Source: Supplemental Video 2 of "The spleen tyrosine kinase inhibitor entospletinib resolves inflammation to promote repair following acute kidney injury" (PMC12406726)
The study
The authors clamp the left renal pedicle of mice for 30 min, then release it (ischemia-reperfusion injury, IRI). They test what entospletinib, an inhibitor of spleen tyrosine kinase, does to the injured kidney and its immune cells.

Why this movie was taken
It is the drug-treated half of a pair; the other movie shows a vehicle-treated mouse. A live, anaesthetised LysM-gfp/gfp reporter mouse received a single dose of entospletinib before IRI, and its exteriorised kidney was filmed by multiphoton intravital microscopy 24 h after injury (D1). Bright green: LysM-GFP cells, mainly neutrophils and monocytes. Blue: Qtracker 655, injected into the blood, marking capillaries. Dark green: tubule autofluorescence. The file opens with a title card, followed by a single panel. The clock at top right reads about 3 min 3 s in the last frame; the frame interval is not stated. Scale bar 25 µm.

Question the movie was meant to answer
How many GFP-positive leukocytes are present in the kidney, where are they relative to capillaries and tubules, and how do they look and move?

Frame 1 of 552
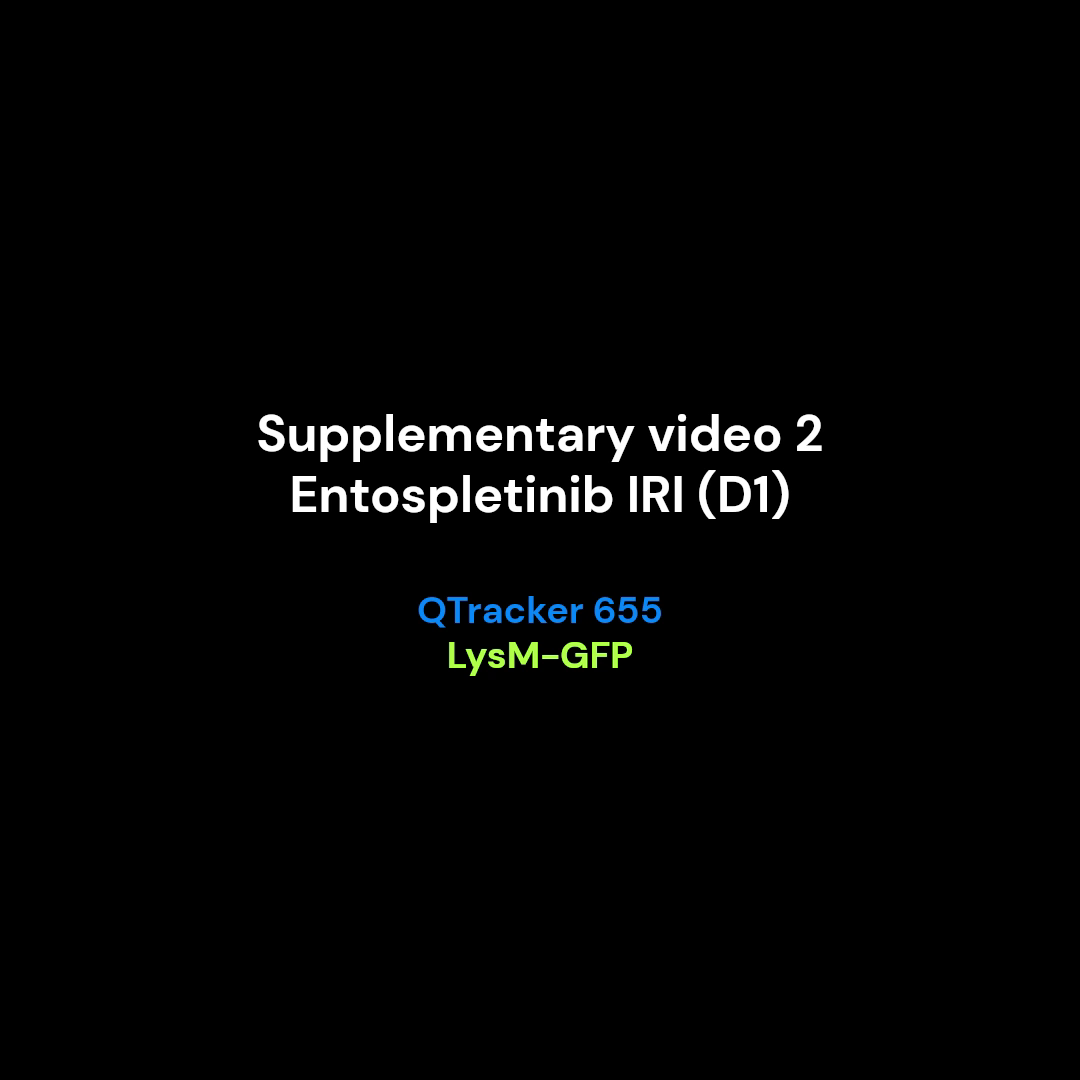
The system is the outer cortex of a living mouse kidney, where packed tubules reabsorb filtrate and return it to the peritubular capillaries threading between them. Proximal tubule cells depend heavily on oxidative metabolism, so 30 min without blood flow injures them. In other studies of ischemia-reperfusion, dying epithelium releases danger signals, endothelium becomes adhesive, and neutrophils and then monocytes lodge in capillaries or enter the interstitium, where they can plug flow and add oxidant and protease damage.

SYK is a kinase that relays signals from Fc receptors, C-type lectins and β2 integrins inside myeloid cells. In neutrophils, integrin-SYK signalling supports firm adhesion, spreading and activation, so entospletinib might reduce how many cells stay, or change their shape and crawling. It could also act indirectly, through milder tubular injury or less chemokine. LysM-GFP will report the myeloid cells, Qtracker the perfused lumen and autofluorescence the tubules, which together separate intravascular from extravasated cells.

This frame is only the title card, naming the treated kidney at day 1. It shows no tissue, so leukocyte number, position and motion cannot yet be judged. The kidney should be about 24 h into reperfusion, when neutrophil recruitment is typically high, but that is expectation rather than observation.

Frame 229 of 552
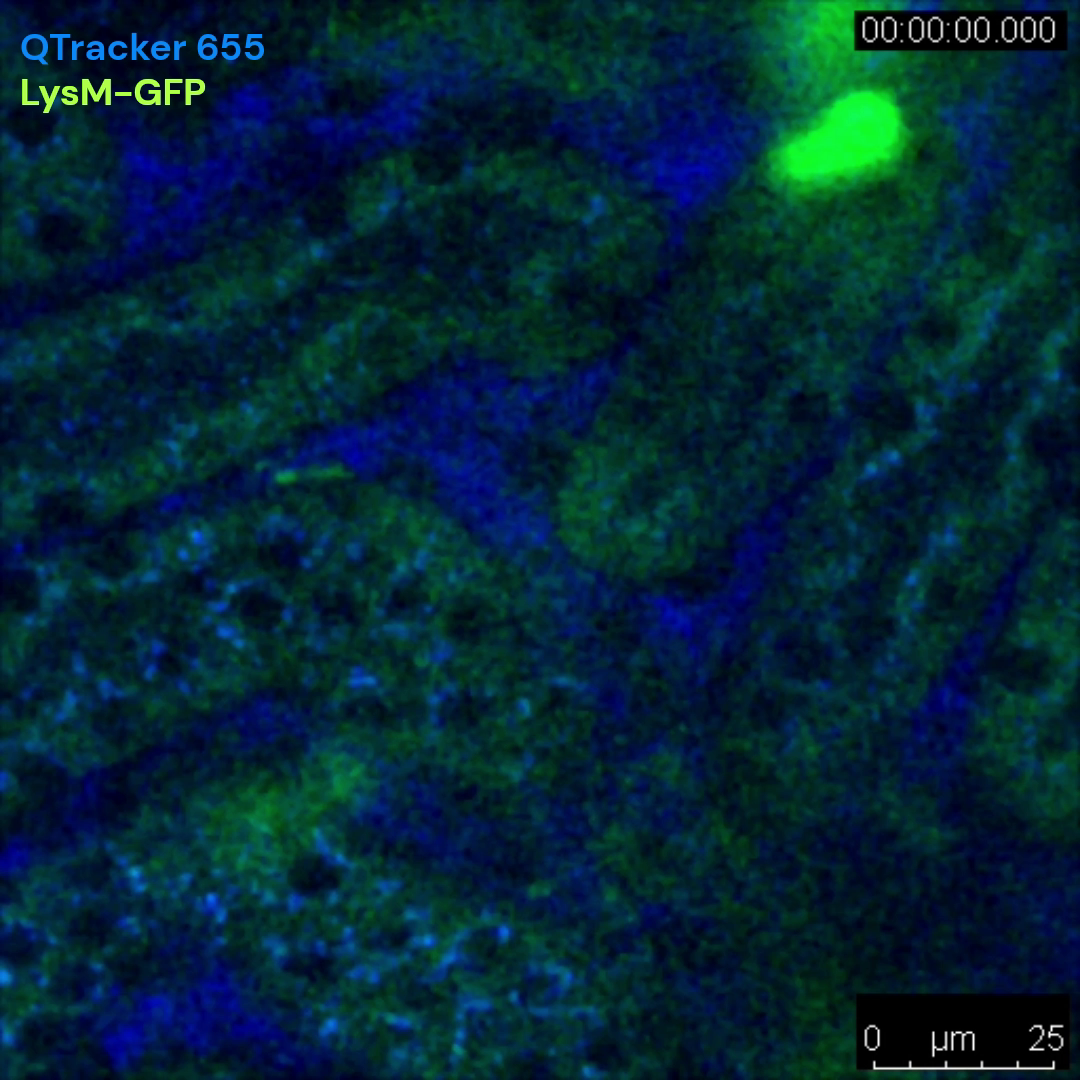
At the start of the recording, this treated kidney holds few myeloid cells in the imaged plane, and its peritubular capillaries contain Qtracker-labelled plasma, so blood is reaching this cortex about 24 h after injury. Only one LysM-GFP cell is sharply resolved in a field about 150 µm across. It is elongated, roughly 19 by 11 µm, which fits a neutrophil or monocyte spread or squeezed against a vessel wall. It sits near a Qtracker-filled capillary, but whether it is inside or outside the lumen is unclear. The haze beside it is probably another GFP-positive cell out of focus.

A thin GFP sliver lies along a capillary between tubules. It may be a leukocyte carried by flow and caught in only a few scan lines, or the edge of a flattened cell.

Tubule cells keep dark nuclei and bright puncta, probably autofluorescent lysosomes. The sparseness fits reduced retention under SYK inhibition, but one field without the vehicle control cannot show it. Motion cannot be judged yet.

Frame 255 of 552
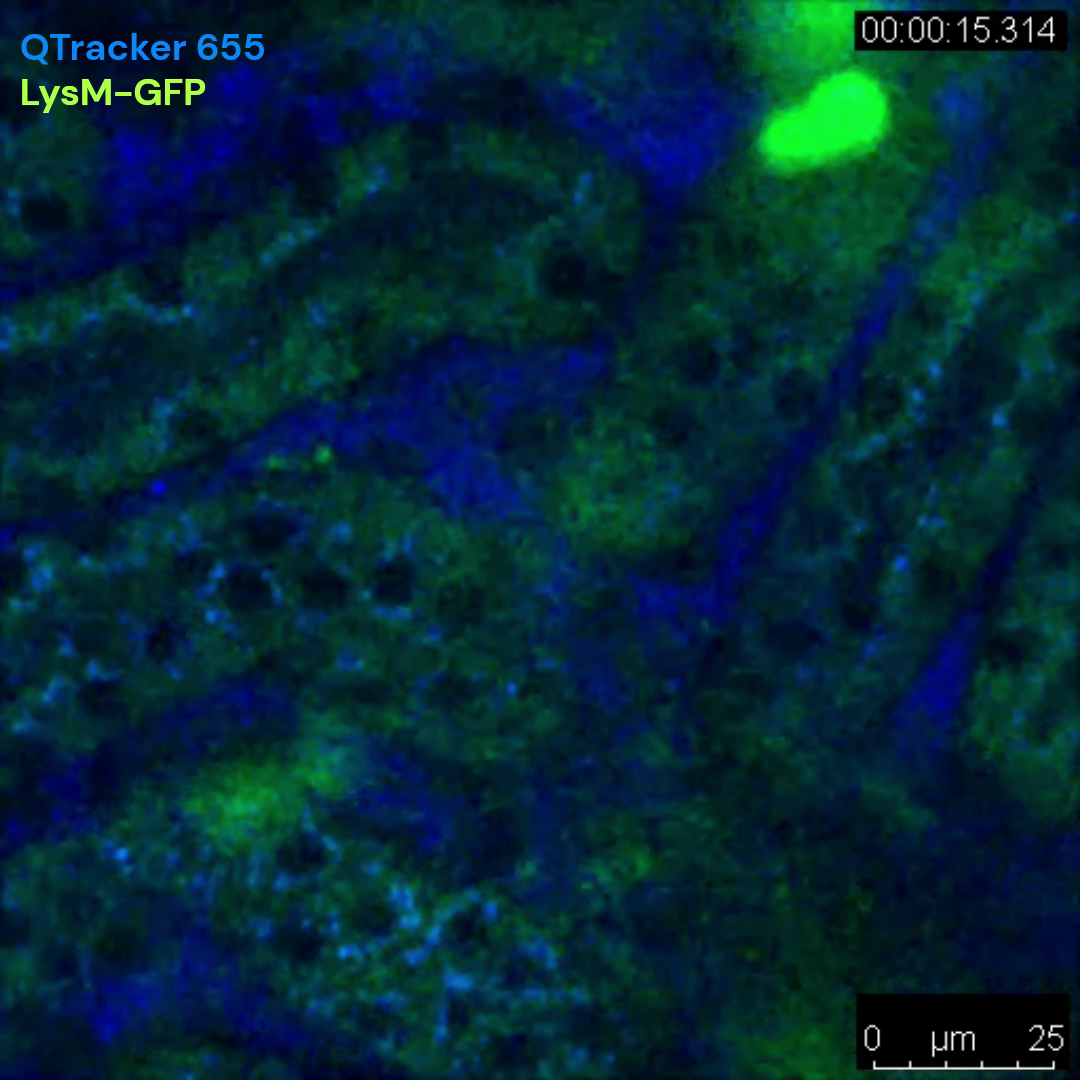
The bright LysM-GFP cell holds its place over these 15 s, as expected of an arrested leukocyte rather than one carried by flow. It shifts about 3 µm, but neighbouring tubule nuclei and capillaries shift by a similar amount, so tissue motion explains most of it. Its elongated, slightly waisted outline barely changes, with no obvious crawling. Firm adhesion, physical trapping in a narrow vessel or residence in the interstitium could each hold it there, and 15 s is short for detecting slow migration.

A faint GFP trace remains where the thin sliver lay beside the capillary. That makes my earlier suggestion of a passing cell less likely and favours the edge of a stationary cell or process.

The long capillary between neighbouring tubules now shows a more continuous Qtracker-filled lumen, probably because breathing or drift changed the optical plane rather than because flow reopened. No additional sharply resolved leukocyte has appeared.

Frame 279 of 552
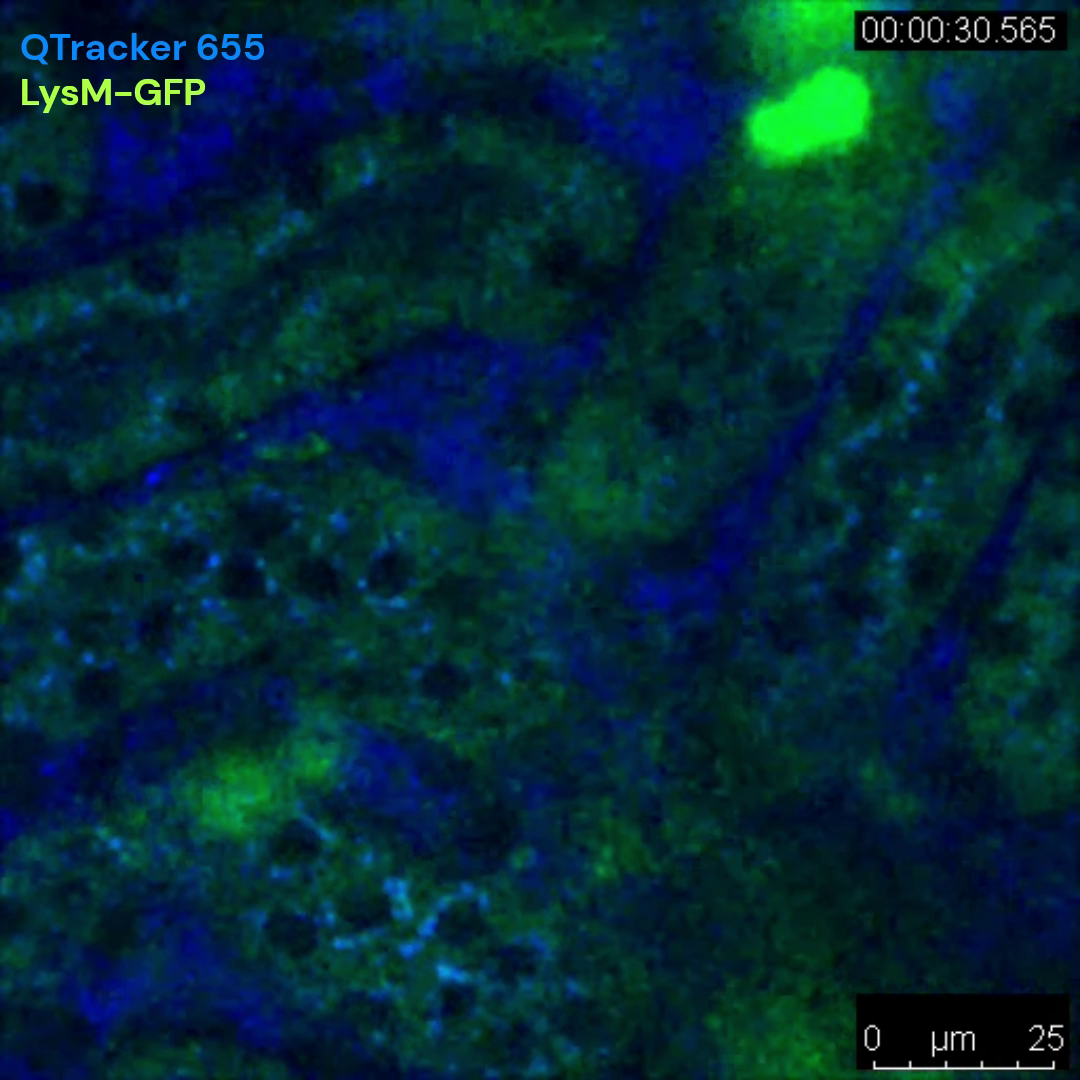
The resolved LysM-GFP cell may be starting to move at 30 s, though it remains nearly in place. It shifts about 2 µm while nearby tubule nuclei and puncta move 1-2 µm with the tissue. Subtracting that leaves roughly 1.5 µm of its own displacement, directed toward the neighbouring Qtracker-filled capillary. That would be about 6 µm/min, slow but plausible for a crawling leukocyte: neutrophils in inflamed cremaster venules averaged about 10 µm/min [PMC4007766]. One step this small could still be focal drift. Its two-lobed body keeps its length and sends out no visible protrusion.

The thin GFP sliver beside the capillary persists for a third time point, which further weakens the passing-cell idea. The diffuse GFP patch between tubules also stays put, probably a stationary myeloid cell above or below the plane, though bright tubule autofluorescence is possible.

Qtracker now outlines a narrow channel joining two wider capillary lumens. Because nearby tubule nuclei change in the same area, a small focal shift is likelier than a vessel opening. No new leukocyte has clearly arrived, so trafficking through this plane looks low, though fast-flowing cells could be missed.

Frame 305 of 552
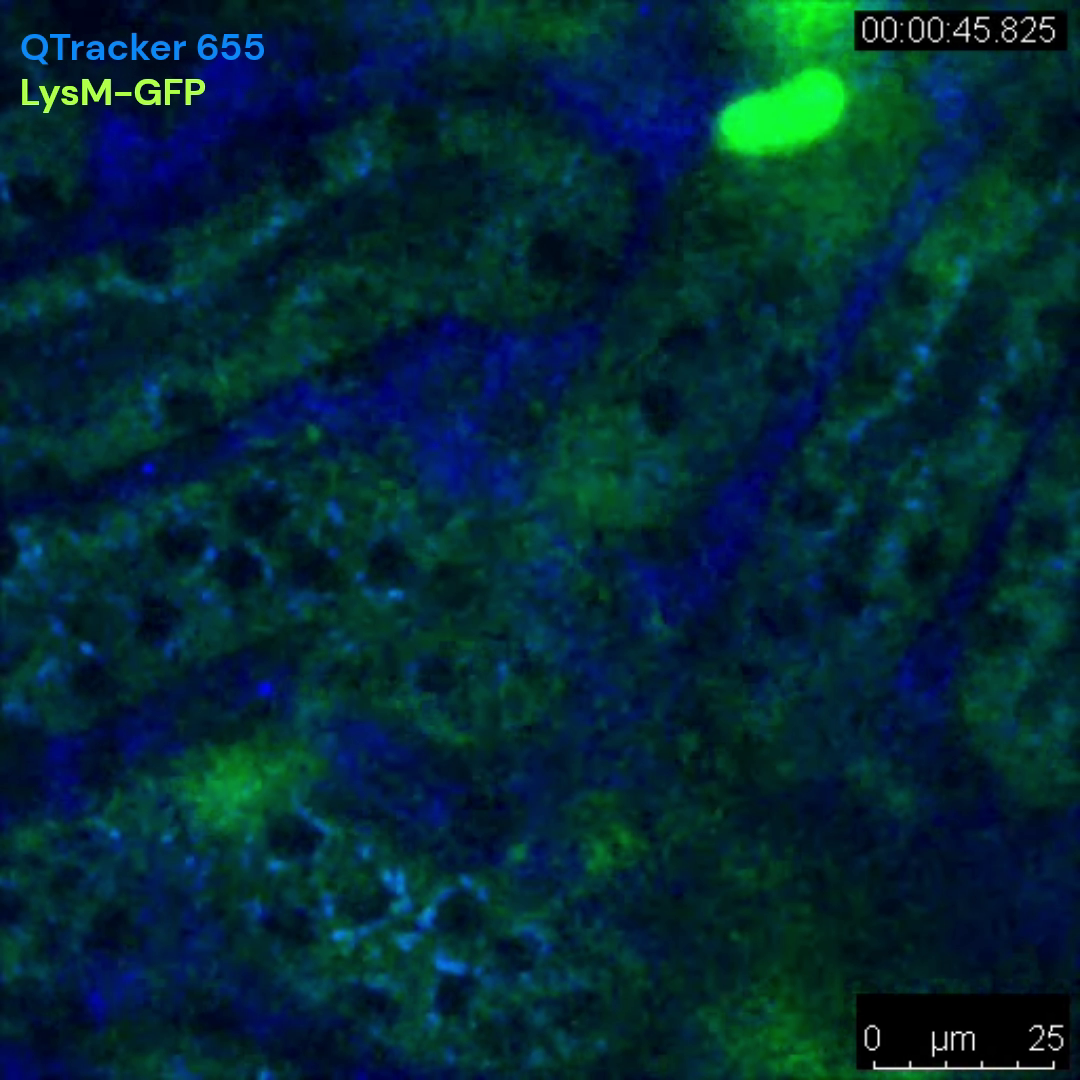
The resolved LysM-GFP cell now appears to be crawling clearly. It has moved about 4 µm in 15 s, while nearby tubule nuclei moved only 1-2 µm, leaving roughly 3 µm of its own displacement. Its body has become smoother and slimmer, and its leading end has closed most of the gap to the neighbouring Qtracker-filled capillary. That pace, near 13 µm/min for this step, is close to the average of about 10 µm/min for neutrophils crawling in cremaster venules [PMC4007766]. Actin-driven shape change is the probable cause, but a focal shift through an obliquely lying cell could mimic part of it. If real, the movement means this cell keeps some motility after SYK inhibition. Contact with the vessel in this plane does not show whether it is inside or outside.

The GFP sliver shrinks to a dot and the diffuse patch loses its second lobe while tubule nuclei sharpen, so focus probably explains both. No additional leukocyte is clearly resolved, and Qtracker still fills the capillaries.

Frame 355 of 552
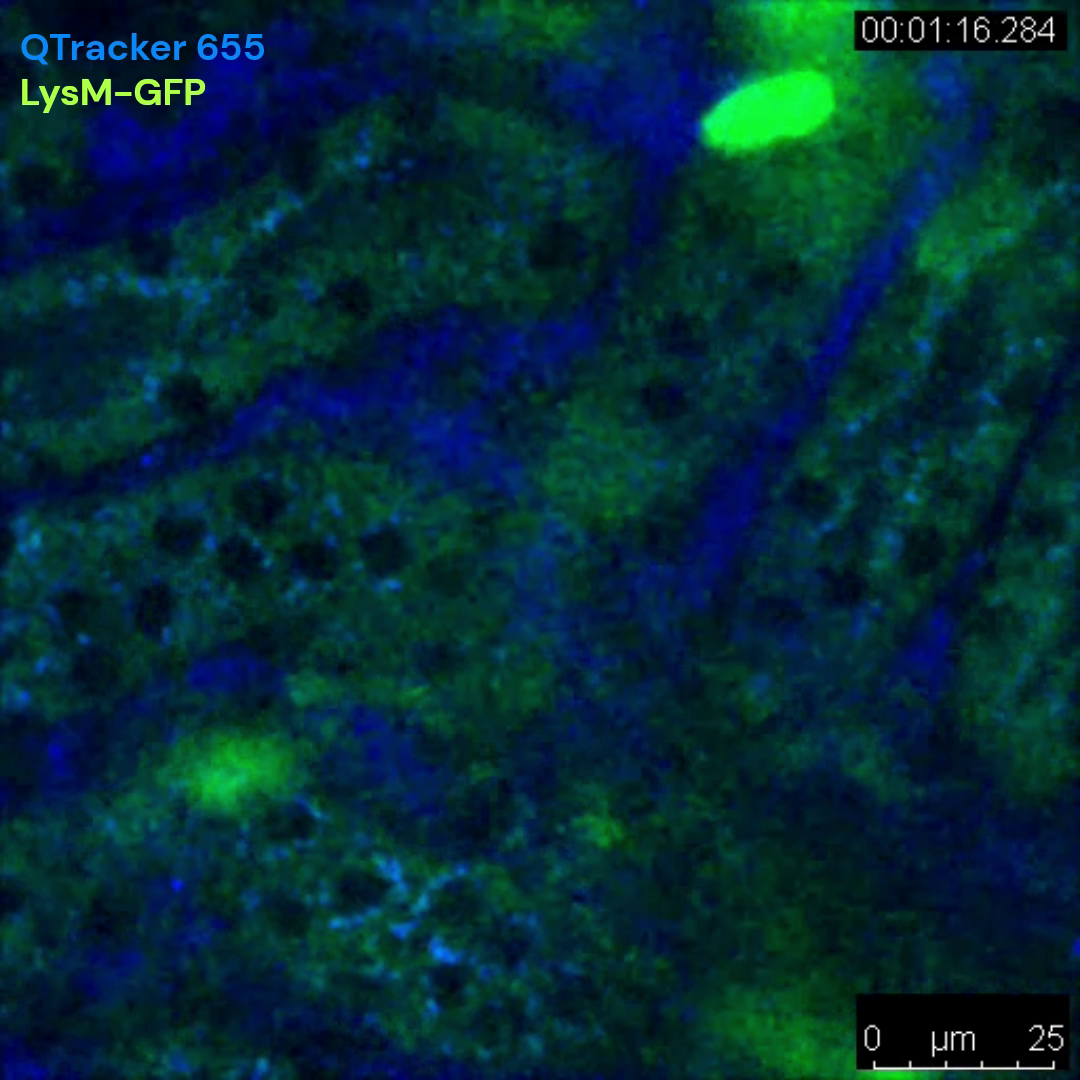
The LysM-GFP cell continues toward the neighbouring capillary, but more slowly. Over 30 s it gains only about 2 µm on nearby tubule nuclei, or about 4 µm/min, after its faster step at 45 s. The advance keeps one direction over two successive steps, which supports crawling with changing speed, although depth drift still contributes. The cell has lost its waist and become a smooth ovoid whose narrow leading end meets the Qtracker-labelled lumen. That fits a polarised leukocyte moving along or toward a vessel wall, but does not show it crossing.

The diffuse GFP patch becomes rounder and brighter while moving only with the tissue. It is probably a stationary myeloid cell lying closer to focus than before, rather than one switching on GFP. Beside it, a capillary segment comes into view as other segments shorten, which also fits a change of plane. No additional leukocyte is clearly resolved, so visible recruitment here remains low.

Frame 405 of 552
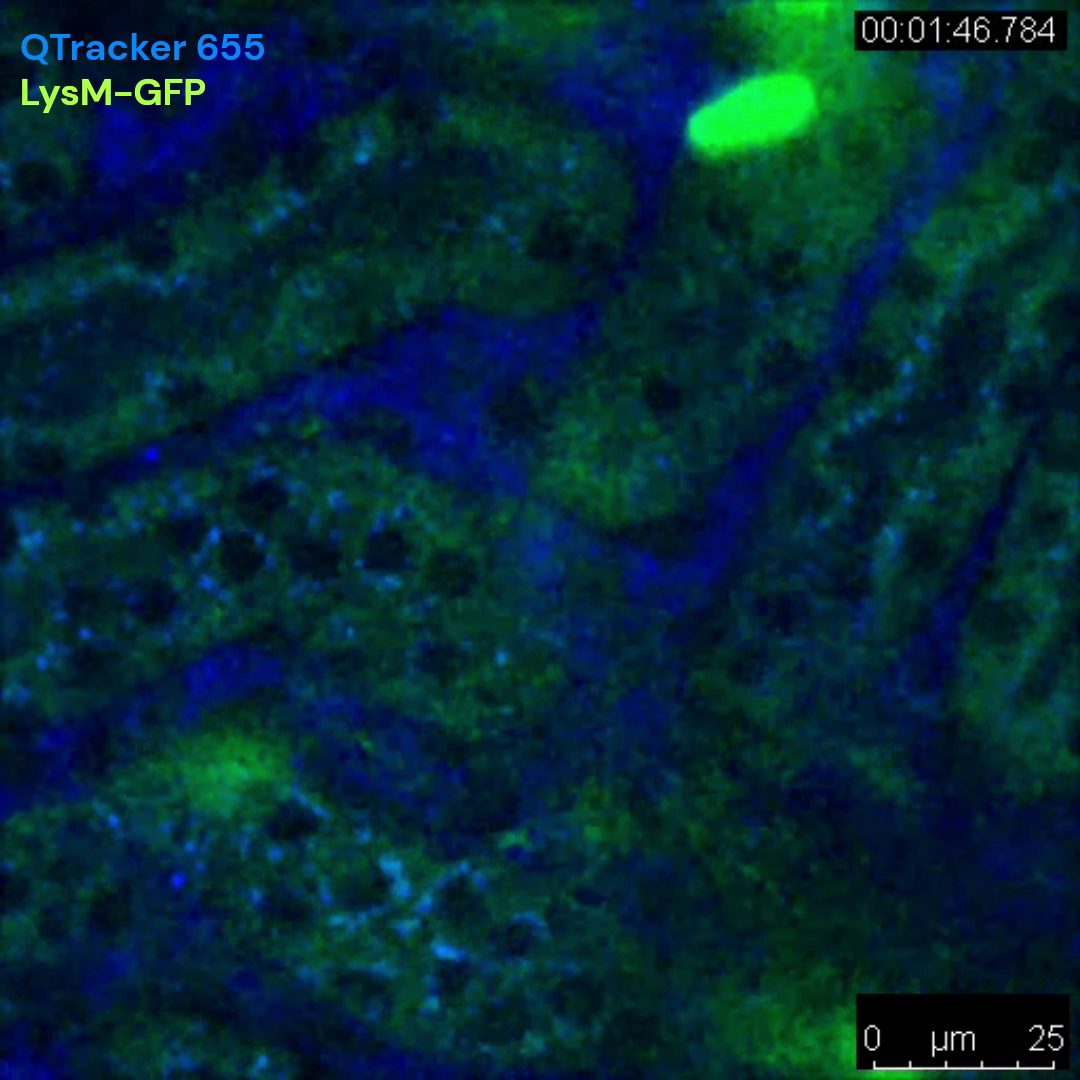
The resolved LysM-GFP cell keeps crawling in the same direction, advancing about 2.5 µm relative to nearby tubule nuclei over 30 s, in two similar 15 s steps. That is near 5 µm/min. Its front and rear move by similar amounts, roughly 2 and 3 µm, so it travels with little change of shape: it stays about 18 µm long and becomes only slightly slimmer against the Qtracker-filled capillary. Such translation fits a polarised cell whose rear keeps up with its front, rather than one stretching out while anchored behind. The cell has not visibly entered or crossed the lumen, so intravascular and interstitial positions both remain possible. Directed movement over successive intervals now makes a purely optical effect less likely and indicates that this cell retains motility after entospletinib.

The diffuse GFP patch dims in place, while a tubule nucleus and a bend of capillary gradually come into view. This suggests focal drift rather than cell departure or vessel opening. No new leukocyte is resolved, and Qtracker still fills the capillaries.

